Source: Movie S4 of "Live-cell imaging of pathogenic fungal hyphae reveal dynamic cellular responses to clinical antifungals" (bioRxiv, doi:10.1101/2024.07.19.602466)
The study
The authors grow hyphae of two fungal pathogens, Aspergillus fumigatus and Candida albicans, in microfluidic chambers, perfuse them with the antifungals Caspofungin or AmBisome, and film their responses.

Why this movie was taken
It follows C. albicans perfused with Caspofungin, a cell wall-active echinocandin, at the inhibitory concentration (MIC, 0.08 µg/ml), in RPMI-MOPS medium at 37 °C. The strain expresses GFP from the ACT1 promoter; it fills the cytosol and is used to follow fungal biomass and cell integrity. Top panel: cytosolic fluorescence, shown in red (pseudocolour). Bottom panel: the matching DIC image. Fluorescence images are projections of a z-stack (the methods give 7 slices, 3 µm apart), one every 15 min. The printed clock runs from 0 to 14 h. A "DRUG ADDED" label is printed on later frames; the caption gives 12 h of drug, which suggests addition near 2 h, but the exact time is not stated. Scale bar 10 µm.

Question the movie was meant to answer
How do the growth, cell shape and fluorescence of C. albicans change over time, before and during Caspofungin perfusion?

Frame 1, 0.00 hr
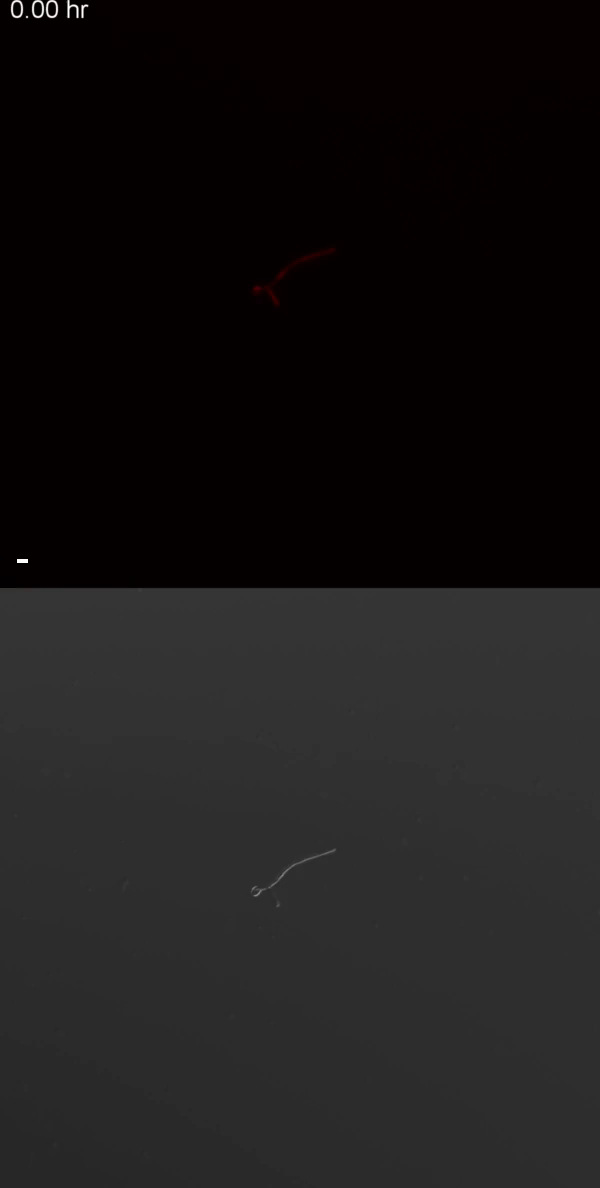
A single *C. albicans* cell has switched to hyphal growth, as serum-free RPMI at 37 °C is known to promote. The round body at one end is probably the mother yeast cell. From it runs a slender hypha roughly 80 µm long, with a short side branch near its base, so at least two tips could be growing. The branch is clear in the GFP projection but barely visible in DIC, probably because it lies out of the DIC focal plane or along the direction of weak contrast.

In hyphae generally, polarized actin and the Spitzenkörper send vesicles to the tip, where Fks1 glucan synthase spins β-1,3-glucan into new wall. Turgor stretches this soft apex while the older wall behind it holds firm. Caspofungin inhibits the synthase, so the experiment will test whether tips can keep extending and whether the wall can contain the cell.

For now the cell appears intact, with smooth, narrow filaments and no swelling or bursting. Cytosolic GFP is retained throughout, though weak and uneven: it is stronger in the mother cell and fades just beyond it, where vacuoles probably displace cytoplasm, as is common in older hyphal compartments. This is the apparent drug-free baseline; growth itself cannot be judged from one frame.

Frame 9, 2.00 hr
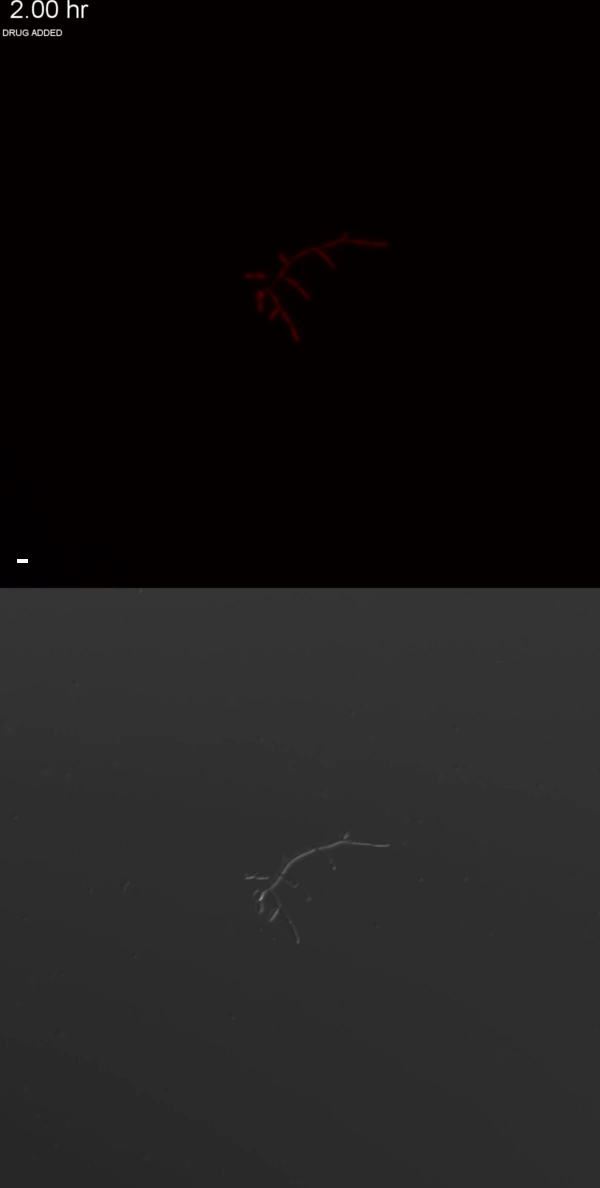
The young colony grows vigorously and becomes a branched mycelium, largely before Caspofungin could act. The main tip advances about 50 µm in 2 h (roughly 25 µm/h), and the original side branch lengthens by 35-40 µm, confirming that both tips were growing. About six or seven new branches or buds emerge along the main hypha, the older branch and near the mother cell. Older compartments have therefore set up new polarized sites, where actin-guided vesicles probably deliver wall-building enzymes.

GFP fills the outgrowths but is faint near several branch bases, fitting the earlier idea that vacuoles occupy older compartments while cytoplasm gathers toward growing ends. The faint, widened look between these times is defocus, since DIC blurs too, not swelling or GFP leakage.

The drug label is already present at 1.75 h, slightly before the expected 2 h. Filaments remain narrow and intact, so there is no visible Caspofungin damage yet; any early slowing of the tips cannot be resolved here.

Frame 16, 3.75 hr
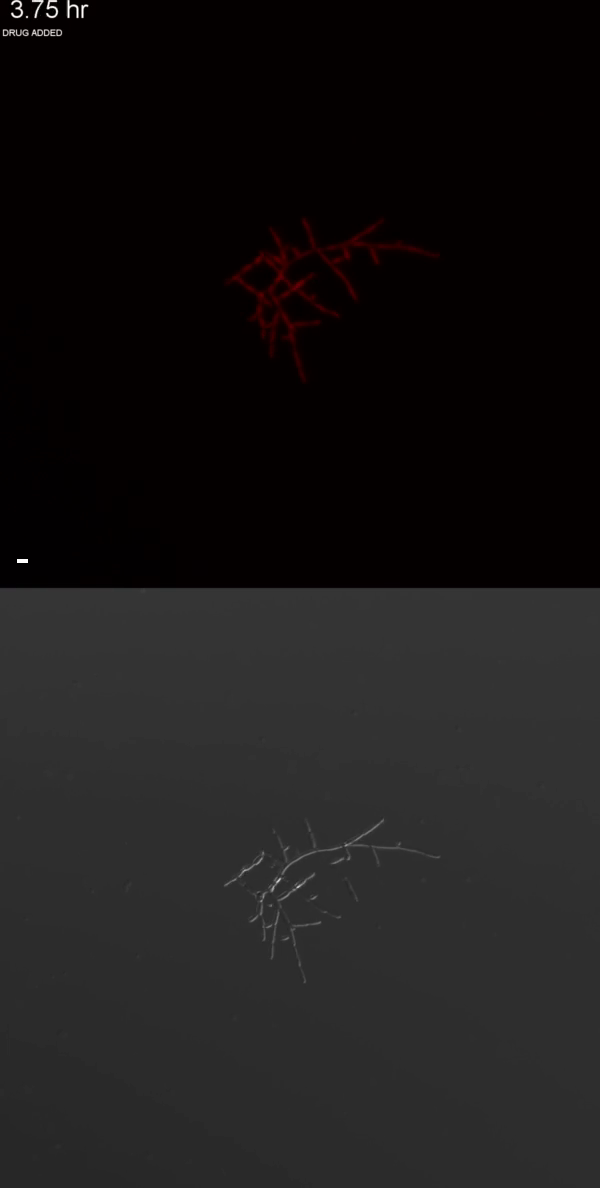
The mycelium keeps growing and branching through nearly two hours of labelled Caspofungin exposure. The main tip advances about 44 µm, still roughly 25 µm/h and without an obvious pause, while the long basal branch gains about 35 µm (20 µm/h). Both rates match those before the drug, so these apices must still be making enough wall to extend. Local drug levels may still be rising, or enough glucan synthase may remain active; chitin compensation is known from other echinocandin work but cannot be seen here.

Most added biomass comes from branching. Earlier buds become hyphae, with one distal branch lengthening by over 30 µm, and visible tips roughly double as new laterals arise on the stem, on branches and around the mother cell. Branching was already under way, so it need not be a stress response.

GFP becomes somewhat brighter, especially in the crowded base, probably through more cytoplasm and overlapping hyphae. No swelling, lysis or lasting GFP loss is evident, though subtle wall changes would escape this resolution.

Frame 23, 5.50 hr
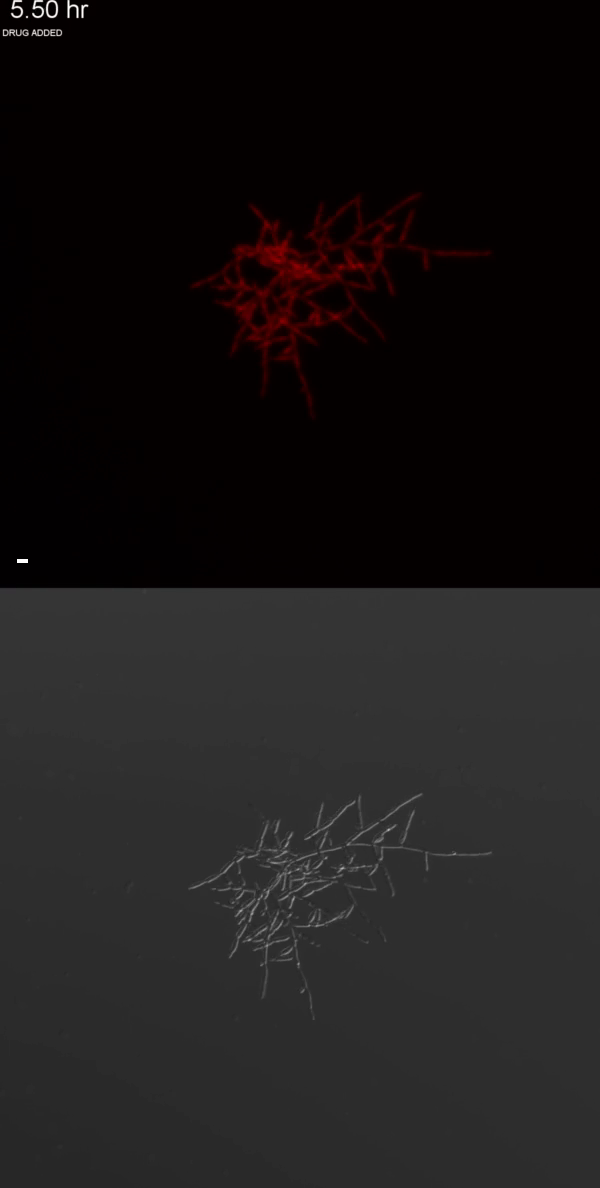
The mycelium still extends and branches after roughly 3.5 h of labelled Caspofungin, so its apices retain enough wall synthesis to grow. The leading tip advances about 44 µm in steady steps, again near 25 µm/h, while the long basal branch gains about 30 µm (18 µm/h), at most slightly slower than before. Rising drug levels become a weaker explanation for this tolerance under continued perfusion; residual glucan synthase activity or compensatory chitin are better guesses, though neither is visible.

Branching adds most of the biomass. Short laterals on the stem and older branches lengthen and bear new ones, packing the centre, while the newest stretch of the leading hypha carries few. This fits a lag, known in *C. albicans*, during which vacuolated subapical compartments delay branching.

The GFP rise is strongest in the crowded core, so overlapping hyphae probably explain much of it, alongside new cytoplasm. Peripheral hyphae remain narrow and fluorescent, with no evident swelling or lysis; the core is too dense to judge individual cells.

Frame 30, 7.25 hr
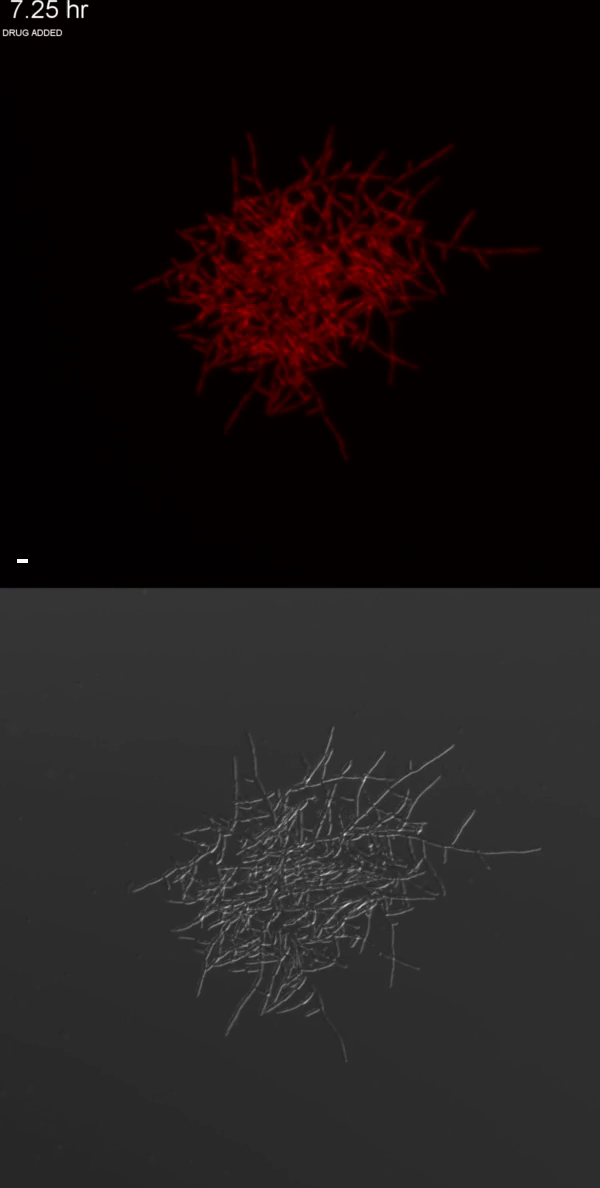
The colony is still expanding about 5.5 h into labelled Caspofungin, so the drug at MIC has not stopped polarized growth. The leading tip advances about 45 µm, steadily at 25-26 µm/h, on a stem whose branch points barely move. Its apex therefore still makes wall strong enough to bear turgor while extending, as expected if glucan synthesis is only partly inhibited or is compensated.

The previously bare stretch of this hypha now branches: a bud visible early in the interval becomes a lateral of about 35 µm, and a second lateral starts nearer the tip. This supports the delayed-branching idea and shows that older compartments can still set up new growth sites under drug.

Branching nearly triples the area covered by GFP and fills the gaps in the core. Some outer hyphae shift sideways or outward as whole filaments, probably pushed by crowded neighbours, so their tip displacement overstates growth. GFP spreads with the biomass, and overlap probably explains the bright core, because the lone leading hypha stays as faint as before. Peripheral hyphae stay narrow and fluorescent, without evident swelling or lysis; sparse damage within the core could be hidden.

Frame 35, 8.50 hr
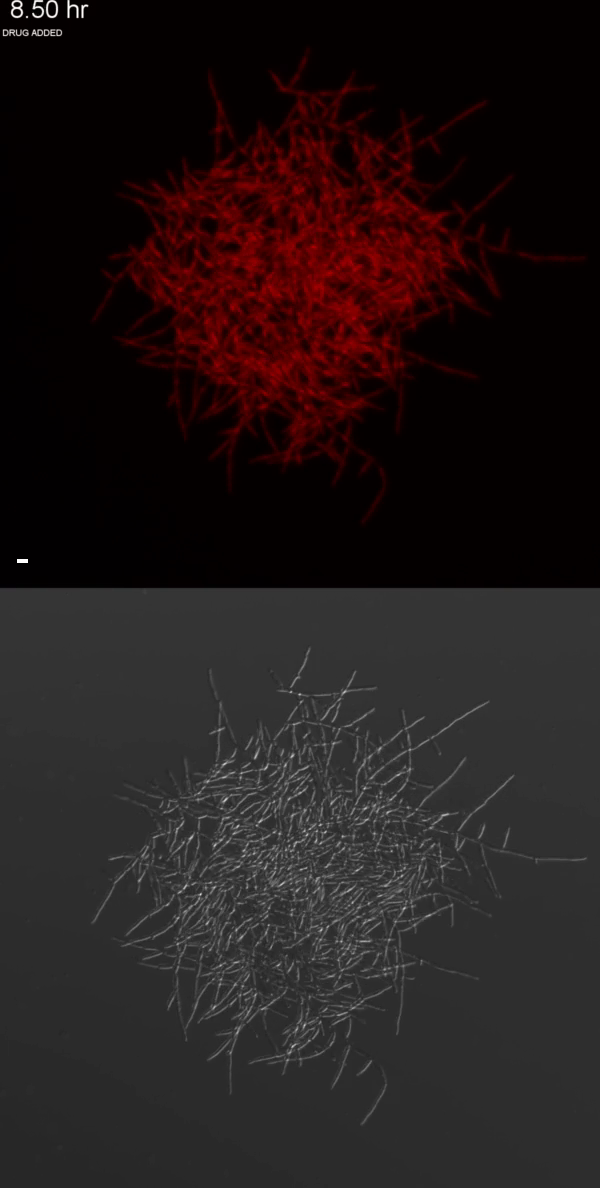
The mycelium still grows and branches about 6.7 h into labelled Caspofungin, doubling its GFP-covered area in 1.25 h. Wall synthesis therefore supports not only existing apices but also newly founded ones. The leading tip moves outward about 40 µm, while the branch points nearest to it shift by only about 5 µm. That leaves roughly 28-31 µm/h of true extension, so this apex shows no slowing.

The lateral noted earlier on this hypha lengthens to about 65 µm, and new short branches appear along the same stem. Branching thus continues to follow behind the tip.

Growth inside the crowded core probably pushes the periphery outward: branch points nearer the core move by about 10 µm, whole filaments shift, and one lower hypha bends sharply near the end of the interval without visibly breaking. Flow or loss of surface contact could also contribute to that bend.

GFP remains in the narrow outer hyphae, with no evident swelling or lysis up to 8.5 h. Dark pockets in the core are probably gaps between hyphae, but dead compartments cannot be excluded.

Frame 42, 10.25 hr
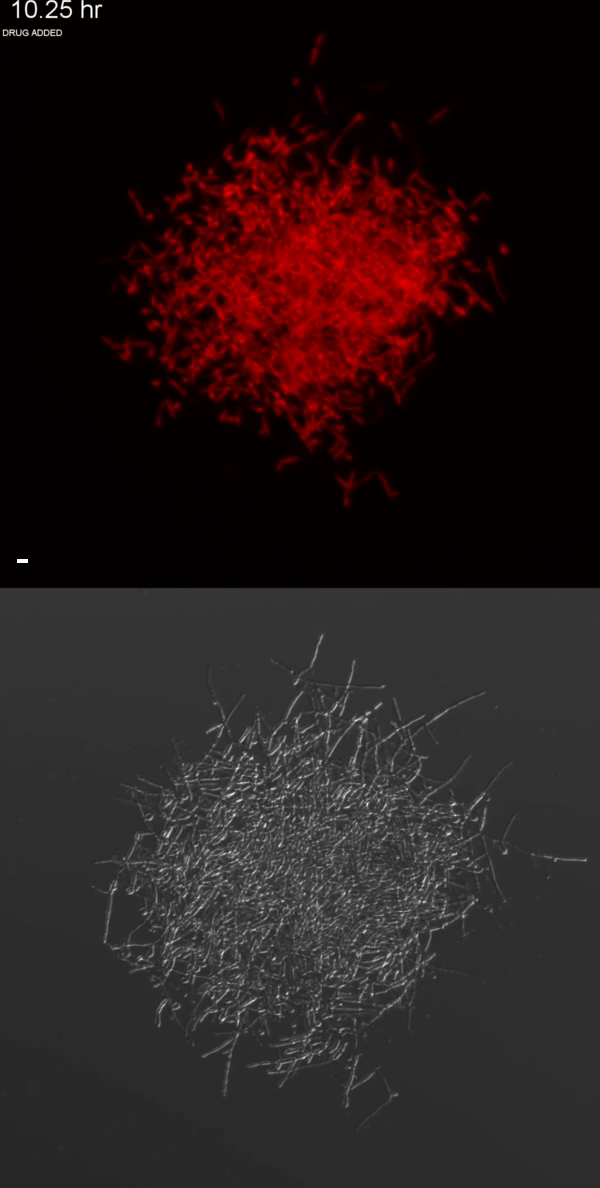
Caspofungin tolerance breaks down about 7 h after the drug label appears: outward growth stops and many hyphal compartments lose their cytosol. By 8.75 h at least three outer hyphae have lost GFP from their outer ends, with a sharp boundary to the fluorescent part behind. DIC still shows the emptied ends as continuous thin walls, and these tips had been extending shortly before. Cytosol has therefore probably leaked through ruptured wall, and the apex, whose wall was built under drug, is a plausible weak point.

The apex is not always first. The leading tip reaches the field edge at 9.0 h, then recoils slightly. The stretch behind it goes dark by 9.25 h, while its apical segment keeps GFP and fades only by 10.25 h. The lower bent hypha loses everything beyond its bend by 9.0 h.

Loss spreads steadily rather than at one moment: the sparse periphery keeps about 70% of its GFP-covered area at 9.5 h, half at 10.0 h and 40% at 10.25 h. Short fluorescent segments survive between dark stretches, suggesting that septa seal living compartments from lysed neighbours, as plugged septa do in filamentous ascomycetes [PMC5745230].

Survivors brighten and look stubbier, even where isolated, so overlap no longer explains the GFP rise. Continued GFP synthesis without extension or condensed cytoplasm are possible; swelling is hard to separate from brightness. Earlier steady growth therefore looks like delayed damage rather than lasting compensation.

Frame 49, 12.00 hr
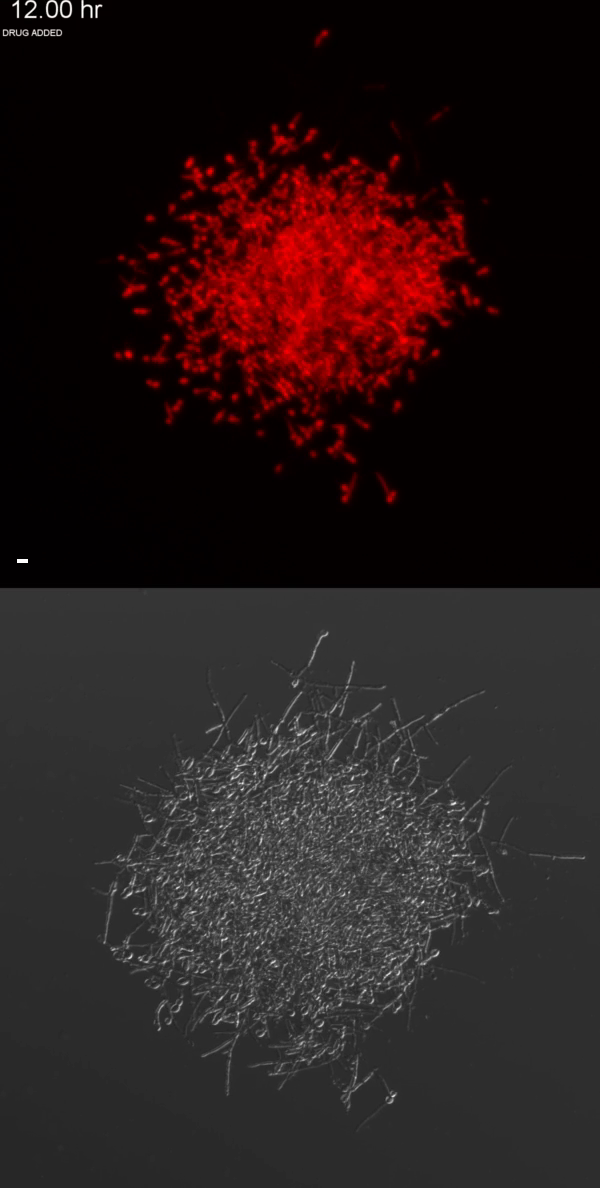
Surviving compartments stop extending as hyphae and begin to grow as rounded cells. The clearest case is the lower survivor at the bend of its emptied hypha. From about 10.75 h a round bulb swells at its outer end and a short side stub swells beside it. By 11.75 h DIC shows two distinct round cells, the larger several micrometres wider than the filament. The neighbouring survivor forms bright knobs in the same way.

These bulbs add material rather than merely gather it. The rod behind the lower bulbs keeps its length and its GFP while GFP in the bulbs roughly doubles, so growth with continued GFP synthesis fits better than cytosol draining from the rod. *C. albicans* hyphae are known to bud yeast cells from subapical compartments [PMC8139900], and a similar isotropic outgrowth is the likeliest reading. Turgor ballooning soft, glucan-poor wall could contribute, especially to the first bulb.

Elsewhere, isolated survivors become wider and brighter, and the core texture in DIC grows more granular, so rounding may be widespread there too.

Lysis slows but continues. The outermost upper survivor loses its inner compartment by 10.5 h, while the outer one stays a rod and grows a bright knob at its tip. No filament advances beyond the earlier colony edge. Retained GFP shows that many survivors still have intact membranes, not that they can recover.

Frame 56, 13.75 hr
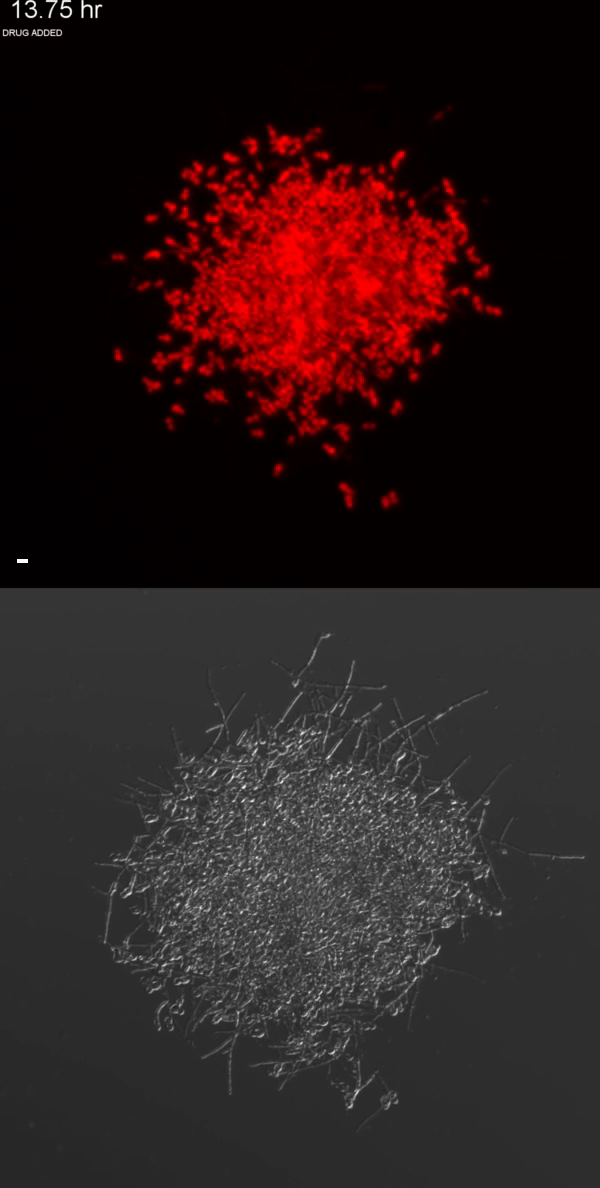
Survivors now bud: they add rounded cells one after another, while the colony still sends out no hyphae after about 12 h of labelled Caspofungin. The lower-right survivor has two round cells at the start, gains a third by about 12.75 h, and by 13.75 h shows a fourth swelling from the largest one. Successive discrete cells are hard to explain by passive ballooning, so new wall is still being made, but around the whole cell surface rather than at one narrow apex. In a sparser Caspofungin-treated colony from the same study (Movie 2), survivors likewise become chains and clusters of rounded cells, whereas its untreated colony stays hyphal and fills the field.

The new cells are not protected from lysis. The rod behind the lower-right cluster loses all its GFP in one step, between 13.0 and 13.25 h. The cluster does not brighten as this happens and the emptied wall looks broken in DIC, so the rod probably lysed behind a septum rather than passing its cytosol on. The outermost upper survivor loses its rod by 12.25 h, holds GFP in its round tip knob until 13.0 h and loses that by 13.25 h.

Losses are now roughly balanced by growth: GFP-covered area bottoms out near 13.0 h and then rises slightly, though brightening contributes and the core begins to saturate. The drug has stopped hyphal expansion without emptying the core or stopping rounded growth.

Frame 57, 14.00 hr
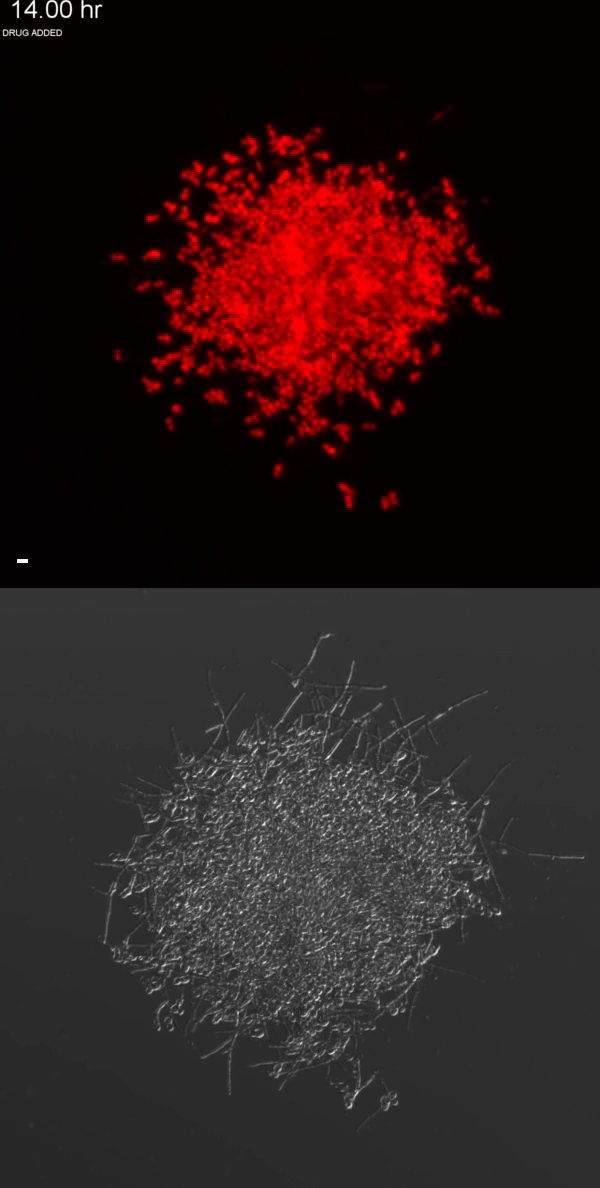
Lysis and budding continue side by side: scattered compartments die at the colony edge, while most survivors hold their cytosol and the mycelium gains no ground. In these last 15 min, a rod-shaped survivor at the upper right loses GFP from its inner part and keeps only a compact outer spot. A neighbouring chain on the right flank loses much of its inward stretch, and an isolated survivor on the left fades to a faint remnant. Their DIC outlines barely change, so cytosol has probably leaked through small wall and membrane failures. Loss of only part of a rod or chain again fits septa protecting the adjoining compartment, though cytosol retracting into the remaining spot could look similar.

The lower clusters keep enlarging, by roughly a tenth in GFP area, as the newest bud on the lower-right one grows out. At MIC, then, hours of normal-looking growth are followed by peripheral lysis, lasting arrest of filaments and a switch to rounded budding growth. Retained GFP with new buds shows incomplete killing. Only drug washout could show whether such cells return to hyphae; in the study's washout of a sparser colony (Movie S5), survivors kept forming rounded, budding chains for the nearly 5 h shown, without regrowing long hyphae.

